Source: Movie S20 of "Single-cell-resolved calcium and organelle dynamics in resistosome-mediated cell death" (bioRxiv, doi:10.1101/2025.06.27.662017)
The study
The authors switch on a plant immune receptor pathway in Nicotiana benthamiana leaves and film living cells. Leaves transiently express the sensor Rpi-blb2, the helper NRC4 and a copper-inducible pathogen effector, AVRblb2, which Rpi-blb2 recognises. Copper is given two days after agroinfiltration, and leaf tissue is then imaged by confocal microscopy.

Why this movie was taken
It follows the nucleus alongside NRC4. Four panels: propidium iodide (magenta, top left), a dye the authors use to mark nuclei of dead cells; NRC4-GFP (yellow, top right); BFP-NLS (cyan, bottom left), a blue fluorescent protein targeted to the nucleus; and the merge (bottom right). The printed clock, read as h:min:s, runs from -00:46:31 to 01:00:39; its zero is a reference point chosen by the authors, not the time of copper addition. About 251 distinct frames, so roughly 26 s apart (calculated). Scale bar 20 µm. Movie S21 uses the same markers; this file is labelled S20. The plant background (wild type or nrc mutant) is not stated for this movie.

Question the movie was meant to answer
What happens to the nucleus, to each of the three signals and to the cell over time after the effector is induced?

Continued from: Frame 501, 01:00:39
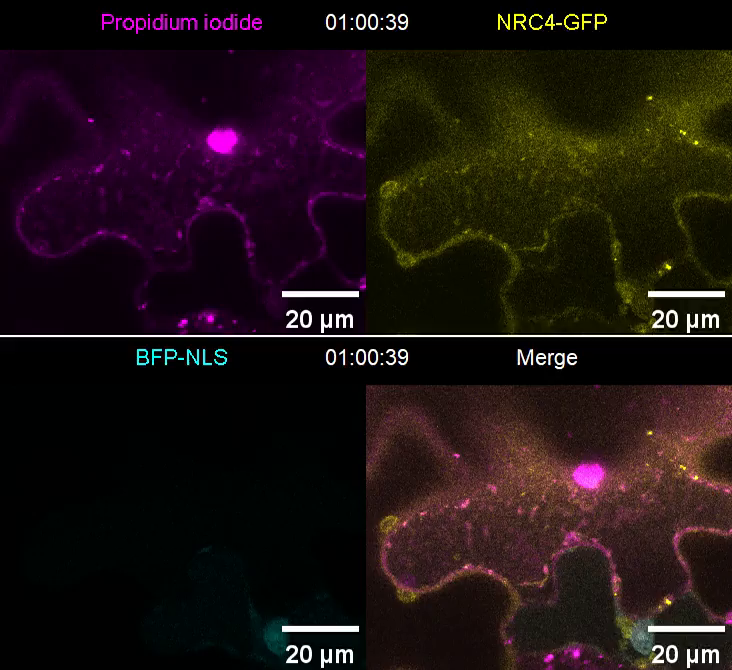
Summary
Rpi-blb2 senses AVRblb2 and activates NRC4. In other work, activated NRC4 forms a calcium-permeable resistosome at the plasma membrane and triggers hypersensitive death. Here, pavement cells died one at a time, their compartments failing in steps.

The upper-right neighbour gained NRC4- and dye-positive granules from about -00:25 and probably collapsed between -00:12:01 and -00:07:31. The central cell kept remodelling its strands, ever more slowly, until about clock zero, with BFP-NLS sealed in its nucleus. NRC4 puncta then appeared along its edge at about 00:00:12, while its nucleus shrank. BFP leaked from the nucleus at 00:03:25 and flooded the lumen from 00:08:46 to 00:09:38, probably through a ruptured tonoplast. Between about 00:15:30 and 00:17:30 the cell lost most remaining BFP and collapsed, its edge lifting off the wall in one place; a compact dye-stained nucleus remained. The lower neighbour's cytoplasm stopped moving by about 00:29; its nucleus leaked BFP from 00:40:29 and its tonoplast probably failed at about 00:50:30. The left-hand cell showed no sign of death.

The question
The movie answers this partly: clearly for the central cell's sequence, less so for its cause. The nucleus is round and sealed at -00:27:14, shrinks from just before zero and releases BFP-NLS at 00:03:25. BFP fills the lumen by 00:09:38 and is near background by 00:17:30. Propidium iodide in the nucleus brightens weakly from the leak onward and strongly after the flood, and the stained mass persists to 01:00:39. NRC4-GFP shifts from a smooth edge to puncta, then dims. The lower cell repeats the leak and then a weak lumenal flood, but with only transient dye and no clear puncta build-up. Weak dye entry and nuclear leakage cannot be ordered. With no effector-free control here, nor any resistosome or calcium readout, the movie cannot show that NRC4 caused these events.

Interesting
1. The tonoplast outlasts nuclear confinement, by about 5.5 minutes in the central cell and 10 in the lower one. Vacuolar collapse may therefore be a late step, not the trigger. I am fairly confident of this order. Whether dye entry also precedes tonoplast failure is unsure: the early nuclear signal is weak, compaction could raise it, and in the companion movie with the same markers (S21) the authors label dye entry only after tonoplast breakdown. A tonoplast marker imaged with propidium iodide, with and without vacuolar processing enzyme inhibitors, would test it.

2. The central cell kept much of its BFP within its border for about six minutes after the flood, then lost it as dye haze rose and the cell collapsed. Large-scale plasma membrane failure may thus coincide with collapse, after any smaller early leak. Confidence is moderate, as quenching could dim BFP and sagging could bring dye-stained wall into focus. Dyes or dextrans of graded size, and a cytosolic protein not targeted to the nucleus, would test it.

3. The nuclei of adjacent cells leaked about 37 minutes apart, and the lower cell's cytoplasm stood still for over 10 minutes before its nucleus leaked. Differing expression or induction is the simplest explanation for the gap; a signal from the dying cell is possible. Confidence in the cause is low. Tagged effector and a calcium sensor, mapped across many cells, or laser killing of single cells, could separate these.

